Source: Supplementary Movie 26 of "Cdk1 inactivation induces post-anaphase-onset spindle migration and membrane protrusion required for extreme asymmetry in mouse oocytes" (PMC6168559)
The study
The authors film live mouse oocytes in the first meiotic division, at high time resolution, to ask how spindle position, the actomyosin cytoskeleton and the cell-cycle kinase Cdk1 relate to the shape and size of the division products.

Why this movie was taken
It belongs to experiments in which spindle movement before anaphase was targeted with myosin II inhibitors. This denuded oocyte, from a B6CBAF1 female, was treated with ML-7 (30 µM, added about 2 h after germinal vesicle breakdown). Single panel: brightfield shows the whole oocyte, merged with a maximum projection of confocal fluorescence. Green is the spindle (SiR-Tubulin) and red is chromosomes (H2B-RFP); these colours are taken from companion movies, as the full legend for this one was not available. Stacks cover 50 µm in 3.5 µm steps, every 5 min. The printed clock is hh:mm relative to anaphase onset, from -00:20 to 01:30. No scale bar is visible in the frames seen.

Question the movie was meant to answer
With myosin II inhibited, what do the spindle, chromosomes and cell outline do around and after anaphase onset, and what are the relative sizes of any products?

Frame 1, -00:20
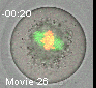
This mouse oocyte is in late meiosis I, holding its paired homologous chromosomes on a spindle about 20 minutes before it separates them. In mouse oocytes the spindle has no centriolar centrosomes; its barrel of microtubules forms near the cell centre, and an actin network, with myosin II implicated, then carries it toward the cortex. Once the checkpoint is satisfied, APC/C activity destroys securin and cyclin B1, so separase cuts arm cohesin and Cdk1 activity falls. Anaphase and an actomyosin ring then normally pinch off a small polar body from a large egg. ML-7 inhibits the kinase that activates myosin II, so the treatment asks what happens to spindle, cortex and division sizes when both migration and contraction may be impaired.

Here the spindle is assembled and bipolar, with SiR-Tubulin filling both halves and H2B-RFP chromosomes gathered in a broad, ragged band across its middle, consistent with metaphase I. Neither pole reaches the cortex: the spindle still lies near the cell centre, within a granule-rich zone, which fits blocked or delayed migration, although a projection hides depth and one frame cannot show movement. The cortex is round and smooth, with no bulge or furrow yet.

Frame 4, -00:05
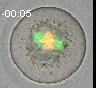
The oocyte is still holding its homologues in metaphase just minutes before anaphase, and its spindle is not travelling. Over these 15 minutes both SiR-Tubulin-labelled poles keep their places well short of the cortex and the spindle axis does not turn appreciably. This strengthens the reading of impaired migration, since untreated mouse oocytes usually have one pole close to the cortex by now; movement in depth would still be missed in projection.

The H2B-RFP chromosomes stay as one ragged mass, so cohesion is probably still resisting the poleward pull. A persistent projection toward one pole may be a stretched or poorly aligned bivalent, or a plate seen at a tilt. APC/C is probably already destroying securin and cyclin B1, but neither is labelled here. Granules around the spindle shuffle slightly without moving it, and the cortex stays round, with no sign yet of where it might furrow.

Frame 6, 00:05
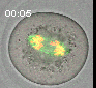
The oocyte has entered anaphase I, and its homologues part within about ten minutes. At onset the H2B-RFP mass splits into two linked halves; five minutes later two separate sets lie well apart, with no obvious chromatin bridge. Separase has therefore probably cut arm cohesin, and the earlier protruding chromosome did not block segregation. One set trails a lobe toward the midzone, perhaps slower chromosomes or a tilted set. Chromosomes approach the poles while the spindle lengthens by roughly a third, so anaphase A and B overlap. SiR-Tubulin is now faint between the sets, presumably the sparser interpolar microtubules.

The spindle extends both ways and stays near the cell centre, so neither pole contacts the cortex. Yet the oocyte turns from round to slightly oval, roughly along the spindle axis, between 00:00 and 00:05. Residual equatorial contractility or polar softening as Cdk1 falls could do this, as could spindle force transmitted through cytoplasm. No furrow is visible yet.

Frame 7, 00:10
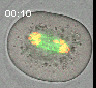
The oocyte is building its central spindle while its cortex reshapes along the spindle axis. The two H2B-RFP sets are about a third farther apart and now sit at the spindle's visible ends. Those ends have barely moved, so most of this step is probably anaphase A, though the SiR-Tubulin caps beyond the chromosomes have faded, making true pole positions uncertain. Between the sets SiR-Tubulin is now denser, as expected when falling Cdk1 lets crosslinkers such as PRC1 bundle antiparallel microtubules. The trailing lobe now looks nearly detached from its set, favouring one or a few lagging chromosomes over a tilted set.

The oocyte lengthens further and its flanks beside the midzone flatten, without a clear furrow. Since the spindle barely lengthens and touches no cortex, spindle pushing alone becomes less likely. Equatorial tension or polar relaxation fits better, perhaps because ML-7 leaves some myosin II active through other kinases such as ROCK. Flattening near mid-cell would favour similar-sized products if a furrow forms there.

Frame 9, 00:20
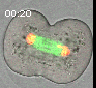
The oocyte has begun cytokinesis, with a furrow cutting in around mid-cell instead of budding off a small polar body. One flank dents by 00:15 and becomes a deep, sharp cleft by 00:20, while the opposite flank is only shallowly indented. The two furrow sides define a plane roughly perpendicular to the spindle and through its middle, so the midzone is probably setting the division site. In other cells, central-spindle proteins activate Ect2 and RhoA at the nearby cortex; the deeper side is also the one nearer the spindle, fitting such a signal. Mouse oocytes whose anaphase spindles move too slowly likewise furrow from one side, the side closer to the midzone (PMC7341875). Such focused ingression suggests ML-7 leaves substantial contractility, favouring equatorial tension over polar relaxation alone.

SiR-Tubulin becomes denser between the H2B-RFP sets, whose centres move about a quarter farther apart. Most of this comes from the sets compacting and the lagging lobe largely rejoining its set, which nearly doubles the clear gap between them. Their outer edges part by only about 6% and the spindle grows by less than a tenth, so anaphase B adds little in this step. The prospective products are similar in size, but remain joined.

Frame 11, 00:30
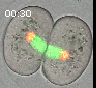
The oocyte is constricting nearly to completion through its middle, dividing into two large, similar-sized products instead of an egg and a small polar body. The leading furrow reaches the edge of the spindle by 00:25, when the shallow opposite flank has also become a sharp cleft; by 00:30 a boundary crosses most of the oocyte. Closure this fast argues that ML-7 has not abolished cortical contractility, though residual myosin II is inferred.

The leading furrow probably pushes the midzone ahead of it, since the spindle now bends toward the later-furrowing side. SiR-Tubulin splits into two dense halves around a narrow dark line, perhaps the membrane or a crosslinker-packed overlap that excludes dye. The halves are still broad, not gathered into a thin midbody, so a cytoplasmic connection may persist.

The H2B-RFP sets, one in each product, part by only about another tenth between their centres and about 3% between their outer edges, so spindle elongation has nearly ended while the sets still compact slightly. One set keeps a small trailing projection, clear of the cleavage plane.

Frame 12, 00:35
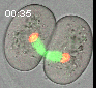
The furrow is now squeezing the central spindle itself, starting to turn it from a broad bundle into a narrow midbody precursor. The later-furrowing flank has cut in to the spindle's edge, so cortex closes on the microtubules from both sides, and the SiR-Tubulin waist narrows by a little more than a quarter in five minutes. The half-spindle in one product also slims, probably as its microtubules are gathered toward the waist or begin to disassemble.

The midzone shifts further toward the later-furrowing side and the spindle folds more sharply there, supporting the idea that unequal ingression pushes it. The H2B-RFP sets are no farther apart in a straight line, and the bent path between them is nearly unchanged, so anaphase B has essentially stalled. Continued narrowing without elongation points to the contractile ring, rather than spindle stretching, as the driver, despite ML-7. The two products remain similar in size, still linked by microtubules, so abscission has probably not occurred.

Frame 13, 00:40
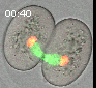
The dividing oocyte is remodelling its pinched central spindle into an early midbody-like bridge, while chromosome separation has stopped. The waist between the two SiR-Tubulin halves looks darker over a wider zone, but the shadow of the cell boundary lying over the bridge accounts for most of this, and the tubulin signal itself crosses the waist at nearly the strength displayed in the halves. A microtubule bundle therefore still spans the division plane, with no clear local loss. The waist narrows only by about a tenth, so constriction has slowed, probably because the bundle now resists the ring.

The waist keeps moving toward the later-furrowing flank, whose cleft becomes slightly shallower rather than deeper, so ingression from the leading side probably still dominates. One product shifts the same way, but the chromosomes in the other move within a nearly stationary cell, suggesting the bridge drags them. Both straight-line distance and bent path between the H2B-RFP sets hold steady, supporting an end to anaphase B. SiR-Tubulin thins near the chromosomes, consistent with disassembly there. The products stay similar in size and connected, with no evidence of abscission.

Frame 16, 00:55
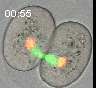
The two products are dismantling the old anaphase spindle unequally while the bridge between them persists. In one product SiR-Tubulin thins into a sparse, tapered strand, fading most near the chromosomes; in the other it stays dense, narrowing later. Both cells inherited matching halves, so this probably reflects uneven microtubule turnover or crosslinking, though signal loss with depth could contribute.

The bridge no longer travels toward the later-furrowing flank, and its bend relaxes. Because the straight-line gap between the H2B-RFP sets nearly holds while the path along the spindle shortens slightly, this is straightening, not renewed anaphase B. Furrow pushing has probably eased. The waist narrows only by about a fifth over these 15 minutes, and its SiR-Tubulin stays as strong as in the denser half, so microtubules still cross the boundary and there is no sign of abscission.

The products press together along a longer boundary that now continues past the bridge as that flank's cleft becomes shallower, from adhesion or slight repositioning. They remain similar in size, each with one compact, still-condensed set, as expected without interphase between meiotic divisions.

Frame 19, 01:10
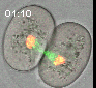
The two products are now dismantling both halves of the old spindle and condensing what remains into a narrow midbody-like bridge. SiR-Tubulin becomes sparser in the thinner half, and the previously dense half also narrows and fades, so the earlier imbalance looks more like a difference in timing than a lasting one. Low Cdk1 and loss of crosslinkers probably favour this disassembly, while bundled overlap microtubules persist at the waist: the bridge narrows there, but its SiR-Tubulin stays nearly twice as strong as in the thinner half and close to that of the denser one.

The bridge drifts back toward the leading-furrow side and straightens further. Both H2B-RFP sets also come slightly closer together, as expected if the remaining spindle shortens or relaxes. Each set broadens across the spindle axis, perhaps through chromosome rearrangement before meiosis II, but no new spindle is evident. The products remain similar in size, flattened against each other, and still bridged, so abscission is not shown.

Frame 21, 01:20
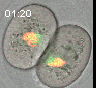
The two products lose their microtubule bridge and begin gathering microtubules separately around their own chromosomes. By 01:15 SiR-Tubulin at the waist has shrunk to a small spot with faint strands, and by 01:20 no continuous bundle crosses the boundary. This fits late bridge disassembly and possibly abscission, but a thin membrane connection could outlast its microtubules.

SiR-Tubulin persists as a patch beside each H2B-RFP set. In one product it goes from diffuse at 01:15 to more compact at 01:20 and no longer points toward the old bridge. Rising Cdk1 and chromosome-driven nucleation may therefore be starting meiosis II spindles, although these patches could still be old spindle remnants; neither is clearly bipolar.

Both chromosome sets spread into irregular, still-condensed masses, consistent with rearrangement before meiosis II. Their separation changes little, so losing the bridge releases no obvious recoil. The products stay similar in size while their contact tilts and lengthens slightly, probably as they shift against each other.

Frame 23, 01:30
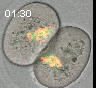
Both products are now reorganising chromosomes and microtubules together, as expected in early meiosis II spindle assembly. In each cell the H2B-RFP set loosens into an elongated, irregular array, while SiR-Tubulin changes from a patch beside it to signal threaded among the chromosomes. This favours new assembly over passive spindle remnants, probably through rising Cdk1 and chromatin-driven nucleation, with motors spreading the chromosomes. Neither array is clearly bipolar or aligned, and overlap in the projection may exaggerate the mixing.

The chromosomes in both products also move toward the cell contact, farther than the cells themselves shift. One set closes nearly a third of its distance to the contact, leaving a cluster lagging at the far side; the other closes about a sixth. Microtubule forces or cytoplasmic flow could drive this.

The products slide slightly against each other but stay similar in size; a small kink without obvious SiR-Tubulin persists near the old bridge, possibly a midbody remnant. Under ML-7, then, a spindle still near the centre at anaphase gave two large products, both showing early meiosis II-like activity, though abscission remains unproven.

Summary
Mouse oocytes normally move the meiosis I spindle to the cortex, so that anaphase and an actomyosin ring remove one chromosome set in a small polar body. In this ML-7-treated oocyte, the spindle holds homologues near the cell centre from -00:20 to -00:05. The H2B-RFP sets separate between 00:00 and 00:05, probably through separase activation and Cdk1 decline. The spindle elongates, mostly by 00:05, without reaching the cortex, while the cell becomes oval by 00:10.

SiR-Tubulin thickens in the midzone, and a furrow cuts in beside it from 00:15, first from one flank and then from both. By 00:30–00:35 a boundary separates two large products linked by a pinched, bent spindle. Chromosome separation has stalled by 00:35. The old spindle thins unequally on the two sides, and the bridge loses its continuous microtubules by 01:20. By 01:30 chromosomes and microtubules intermingle in both products, consistent with early meiosis II spindle assembly, although neither array is clearly bipolar.

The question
The movie answers the descriptive question clearly for this oocyte, but the mechanism only partly. The spindle stays near the centre before anaphase (-00:20, -00:05), homologues separate into two sets (00:05, 00:10), and the outline goes from round to oval to cleft (00:10–00:35). The two products differ by only about 10% or less in projected area, each with one set (00:35–01:30), instead of an egg and a small polar body. In the companion Movie 3, one spindle pole lies at the cortex before anaphase and a small polar body forms.

This fits a division plane set by spindle position. The myosin II inhibitor blebbistatin also gave similar-sized products in 17 of 43 mouse oocytes (PMC3256179). Earlier migration was not filmed, this movie has no matched control, and ML-7's myosin II inhibition was not measured. Furrowing implies that substantial contractility remained. Size is judged from outlines, and abscission is unproven.

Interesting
1. The oocyte elongates along the spindle axis by 00:05–00:10, before any clear furrow and without spindle–cortex contact. The shape change is clear; equatorial tension or polar relaxation is a moderately confident guess. Imaging active RhoA and myosin light chain, with local cortical tension measurements, could separate them.

2. Cleavage starts on the flank nearer the spindle, and the spindle then bends toward the later-furrowing side (00:20–00:40). Oocytes with slow anaphase spindles after Nampt depletion also furrow first on the side closer to the midzone (PMC7341875). A distance-dependent midzone signal could start the furrow, which then pushes the bundle. The sequence is clear, the cause only moderately likely. One could displace the spindle before anaphase, or inhibit Ect2 recruitment, and track both flanks.

3. Both products reorganise chromosomes and microtubules at similar times (01:20–01:30), and both sets move toward the cell contact, one more than the other. Two similar-sized products may both retain meiosis II competence, whereas a polar body usually does not remain a viable egg. But in companion Movie 27, with unequal products, the smaller one also rearranges its chromosomes and microtubules, so this activity alone does not show competence. Confidence is low to moderate, because the movie ends early. Longer imaging with a Cdk1 activity sensor, then activation of separated products, would test it.

